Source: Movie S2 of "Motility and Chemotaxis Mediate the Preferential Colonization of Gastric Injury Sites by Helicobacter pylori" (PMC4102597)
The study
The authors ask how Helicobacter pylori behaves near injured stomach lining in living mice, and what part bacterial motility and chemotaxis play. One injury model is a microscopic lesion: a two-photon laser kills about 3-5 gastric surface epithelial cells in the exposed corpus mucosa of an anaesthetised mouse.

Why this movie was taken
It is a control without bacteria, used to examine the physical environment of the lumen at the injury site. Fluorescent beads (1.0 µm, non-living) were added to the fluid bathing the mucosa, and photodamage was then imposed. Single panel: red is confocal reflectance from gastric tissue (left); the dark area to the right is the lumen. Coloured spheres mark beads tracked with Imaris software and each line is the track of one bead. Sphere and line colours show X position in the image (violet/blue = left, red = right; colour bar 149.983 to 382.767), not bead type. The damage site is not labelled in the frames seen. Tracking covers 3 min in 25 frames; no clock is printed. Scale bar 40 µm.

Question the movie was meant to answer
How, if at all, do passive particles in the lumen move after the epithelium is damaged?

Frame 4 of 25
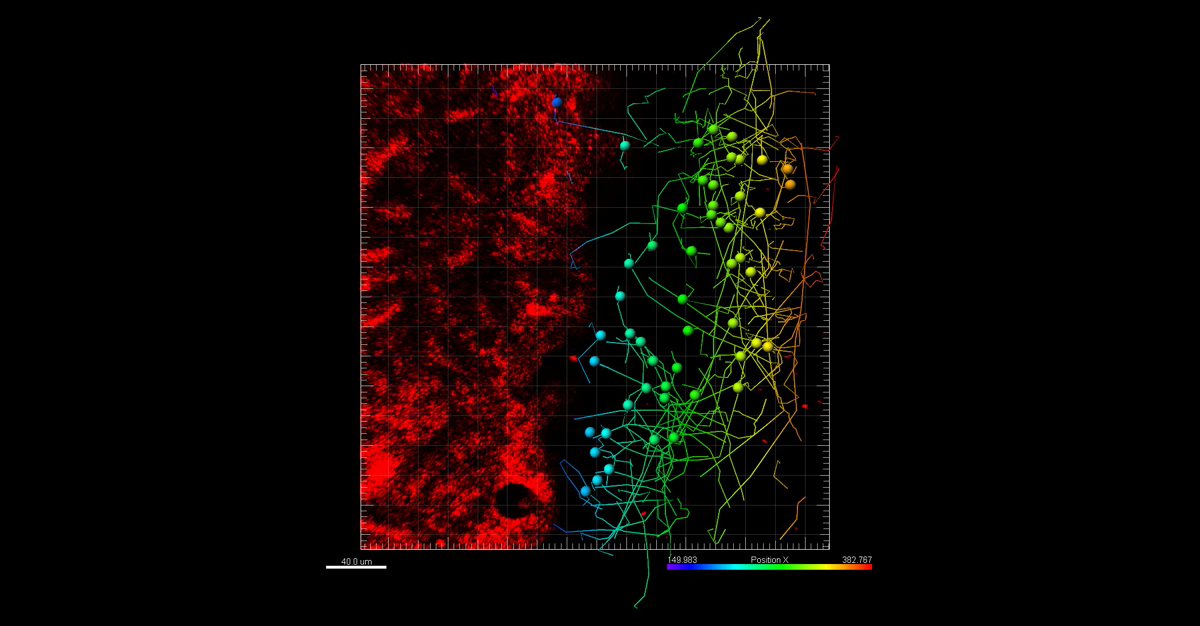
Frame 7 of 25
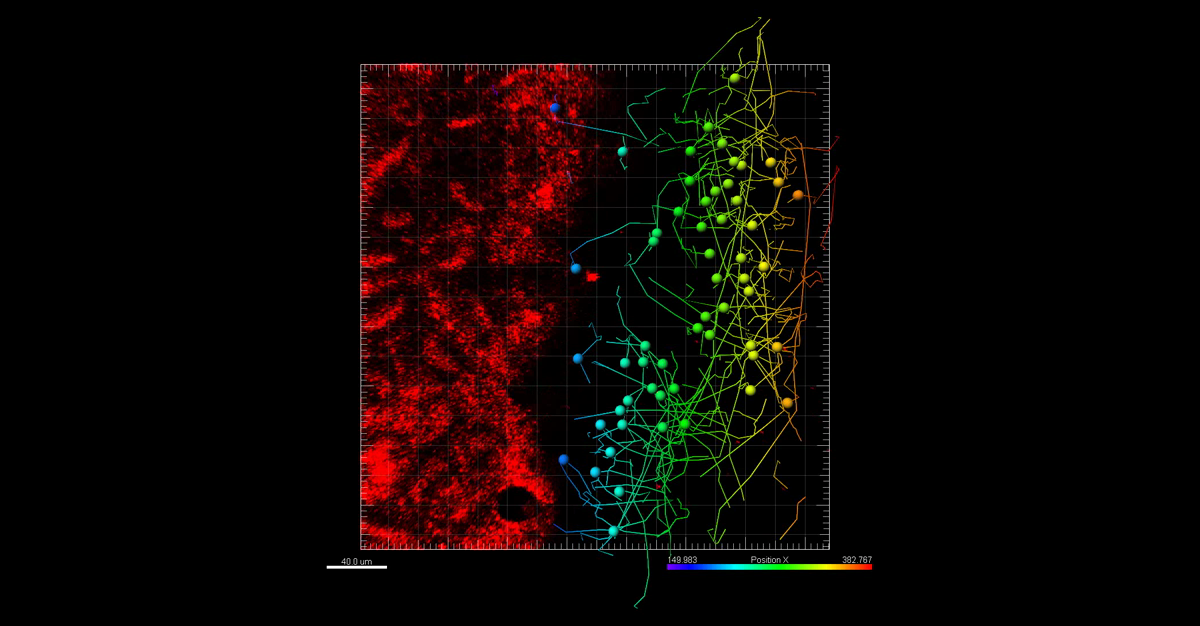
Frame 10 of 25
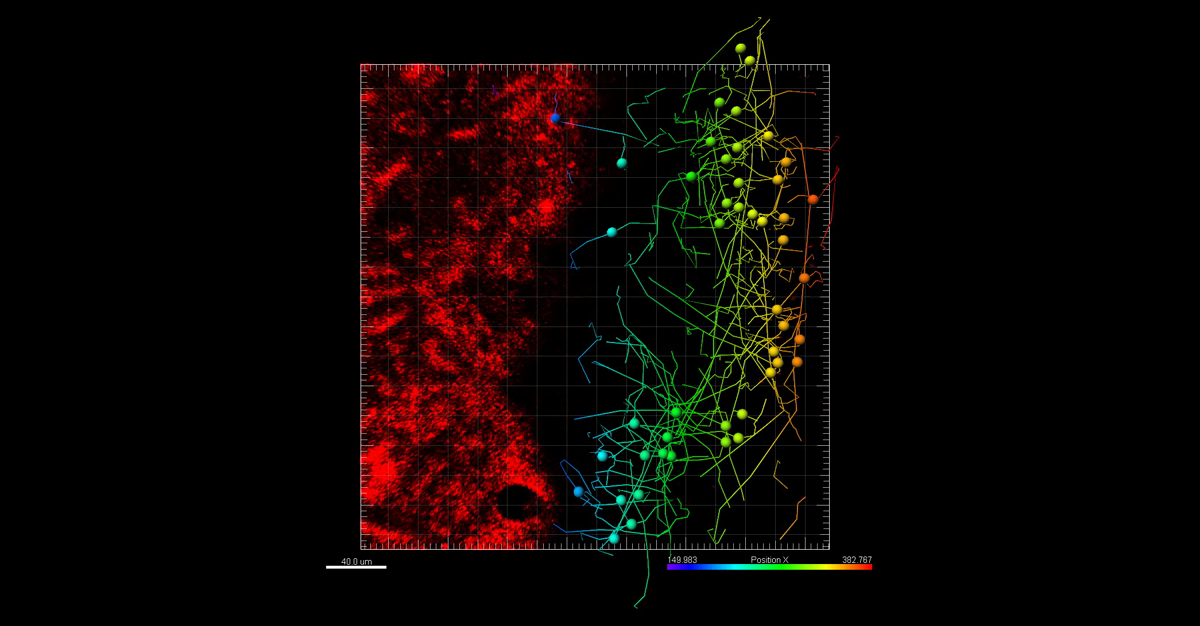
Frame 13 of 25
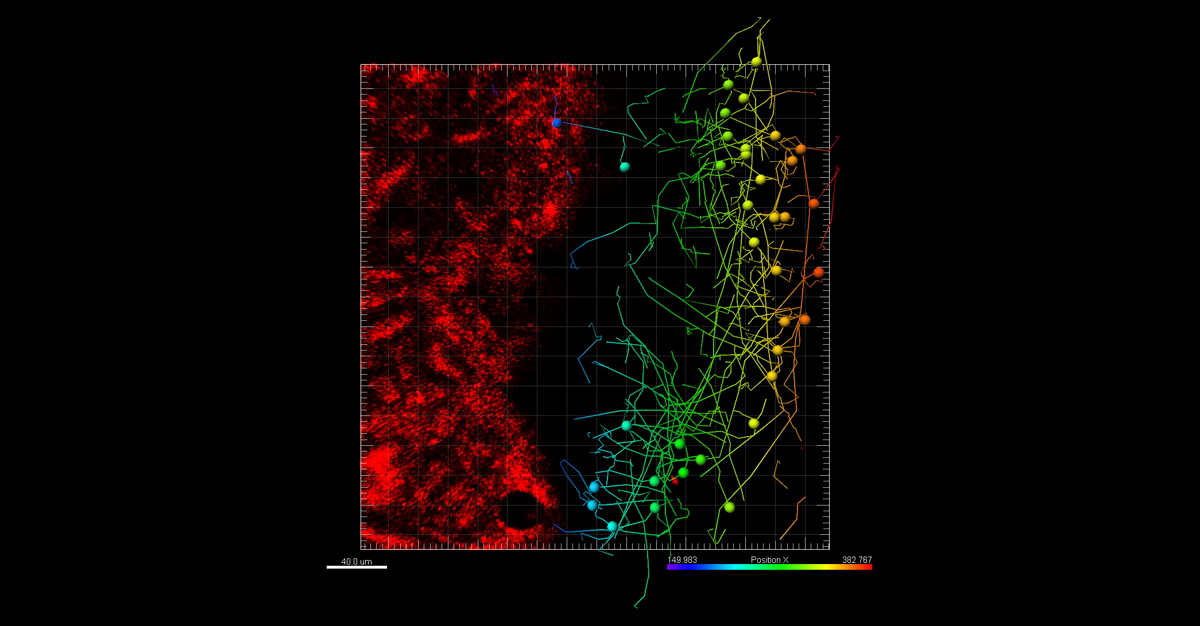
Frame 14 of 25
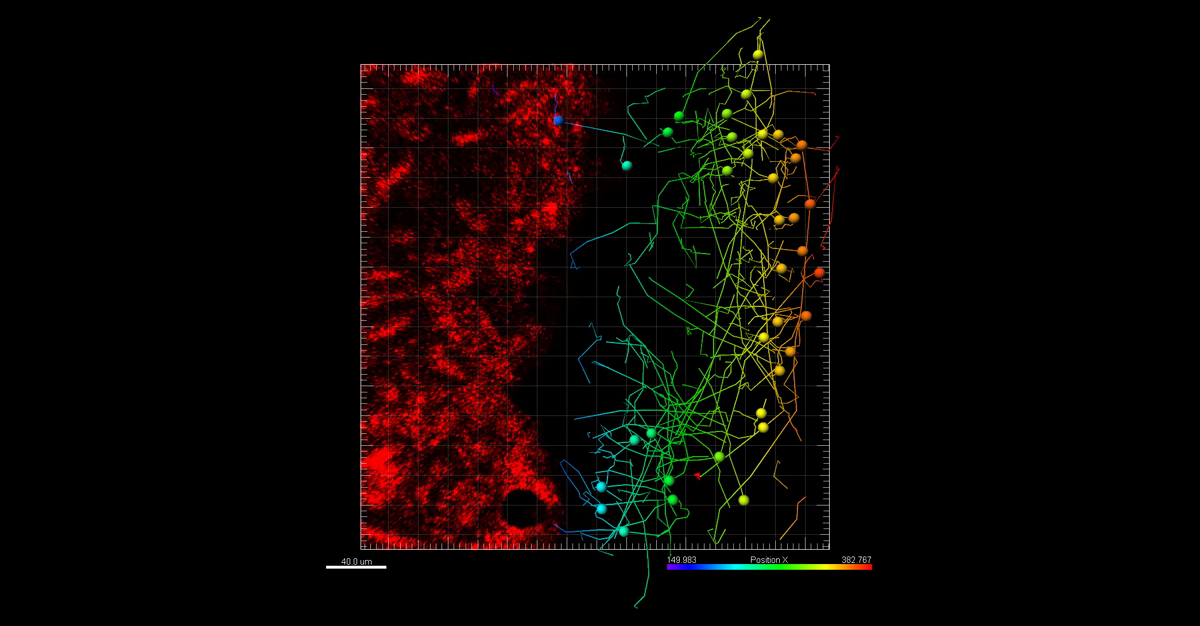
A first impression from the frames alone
Distant beads leave first; the bead closest to the candidate lesion is released later. From frames 6 to 8, beads roughly 40-50 µm off the surface move outward and upward by about 15-20 µm per frame. In the same frames the bead nearest the darkening band stays within about 10 µm of its position and even slips slightly inward. It starts outward only around frames 8-9, then advances roughly 12-17 µm per frame to frame 12. A simple source at the wound in watery fluid should move the nearest particle first and fastest. The delay suggests the bead was held in adherent gel that later yielded or detached, or that the first flow did not begin at the wound. The notes describe the fan but not this order.

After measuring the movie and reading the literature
One late bead, but no far-first order
After a tiny laser wound in the stomach lining, one bead at the tissue edge set off 7-15 seconds later than a bead farther out, but in this single recording the beads as a group did not leave far-first and, if anything, those near the wound moved first.

Three limits come first. The raw bead channel is not shown, so bead identity cannot be checked; there is one lesion in one movie; and the strictest order test, which needs no tracking, is not significant (best p=0.08).

The movie asks how inert beads in the stomach lumen move once a few surface cells are killed. The first reader saw one bead at the tissue edge wait while a bead farther out left, and proposed that distant beads leave first because the near one was held in gel.

That single bead behaves as described, 1 of 1. It lingers in frames 5-7, slides along the surface at 7-8, then moves outward 13-18 um per frame, while a lumen bead moved 24-25 um per frame from frame 6.

As an order of release the claim fails. Before frame 5 almost no bead makes a large step. At frames 5-6, 4 of 7 clearly linked beads within 60 um of the reflective body step more than 10 um, against 1 of 15 beyond 95 um. At 7-8 it is 7 of 10 at 60-95 um and 1 of 12 beyond 95 um; the outer beads follow at 8-10. Scaling each group to its own peak keeps this order, and step length falls with distance. Two beads near the lesion edge, at 18 and 39 um, moved 15 and 22 um at frames 5-6.

Several results go against a tidy near-first story. Three of those seven near beads barely moved, one of the four movers is a doubtful link, and the link-free counts for near and far beads (0 of 6 and 13 of 32 positions re-occupied at 7-8) do not differ significantly. Measured from the reflective body, the late bead is indeed the nearest; measured from the edge facing the published damage mark, it is fourth. So far-first is contradicted, and near-first is likely rather than shown.

Why the one bead trails is untested. Until frame 7 it is drawn inside the tissue outline, behind a reflective body; by frame 8 the local edge has receded past it. I infer it was sheltered and then uncovered. Gel holding is possible, since mucin gel can trap such beads (PMC3794295), and mislinking is possible, since the sphere is missing in frames 1, 3 and 4.

The source paper already reports outward bead flow after damage; Figures 9, 10 and S8 give no order or timing for beads. What remains new is one late bead and an unreplicated hint of outward-spreading onset. A caution for users of these tracks: the field jumps 40 um between frames 14 and 15.

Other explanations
1. Bead held in adherent gel that yielded (about 20%). For: it stays within about 7 um per step at f5-7; a 1 um bead can be immobile in acidic mucin gel (PMC3794295); other near beads also barely moved at f5-6 (3 of 7). Against: mucus not labelled; beads at 18 and 39 um from the edge point moved 15 and 22 um at f5-6.
2. Different particles, mislinking or a false detection (about 25%). For: sphere absent in f1, f3, f4; median bead spacing 12.9 um is similar to the steps; 40% of my links had an alternative. Against: the bead is isolated with a smooth path in f8-12.
3. First flow began away from the wound (about 5%). Against: counts and correlations above.
4. Drift (under 5% in f6-12): well-matched tissue patches move 0-4 px sideways and 0-6 px vertically per step. The 60 px (40 um) field jump is at f14-15, outside the window.
5. Motion out of the plane: not excluded.

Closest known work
Nearest, opened: PMC4102597 (source): same movie, reports outward bead displacement; does not report order of onset. Opened: PMC7061093: photodamage in gastric organoids with the dead cell expelled into the lumen; no luminal tracers. Opened: PMC3794295: review of mucin gel trapping of beads and adherent mucus; no wound. PMC5544714 (abstract only): microparticle adhesion to intestinal mucus; no wound. Left as new: only an unreplicated hint of outward-spreading onset and one late bead.

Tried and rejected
Far-first order: contradicted by counts, by bin-normalised onset and by correlations. Link-free near/far test: same direction, not significant, so near-first is kept only as likely. Drift in f6-12: rejected; the same patch tracking finds the f14-15 jump. S8 asterisk as a precise origin: rejected, since it shifts between PD and 0.5 min while tissue does not, and too few beads lie near it. Repeat in Movie S1: not applicable. Raw bead identity: cannot be checked.

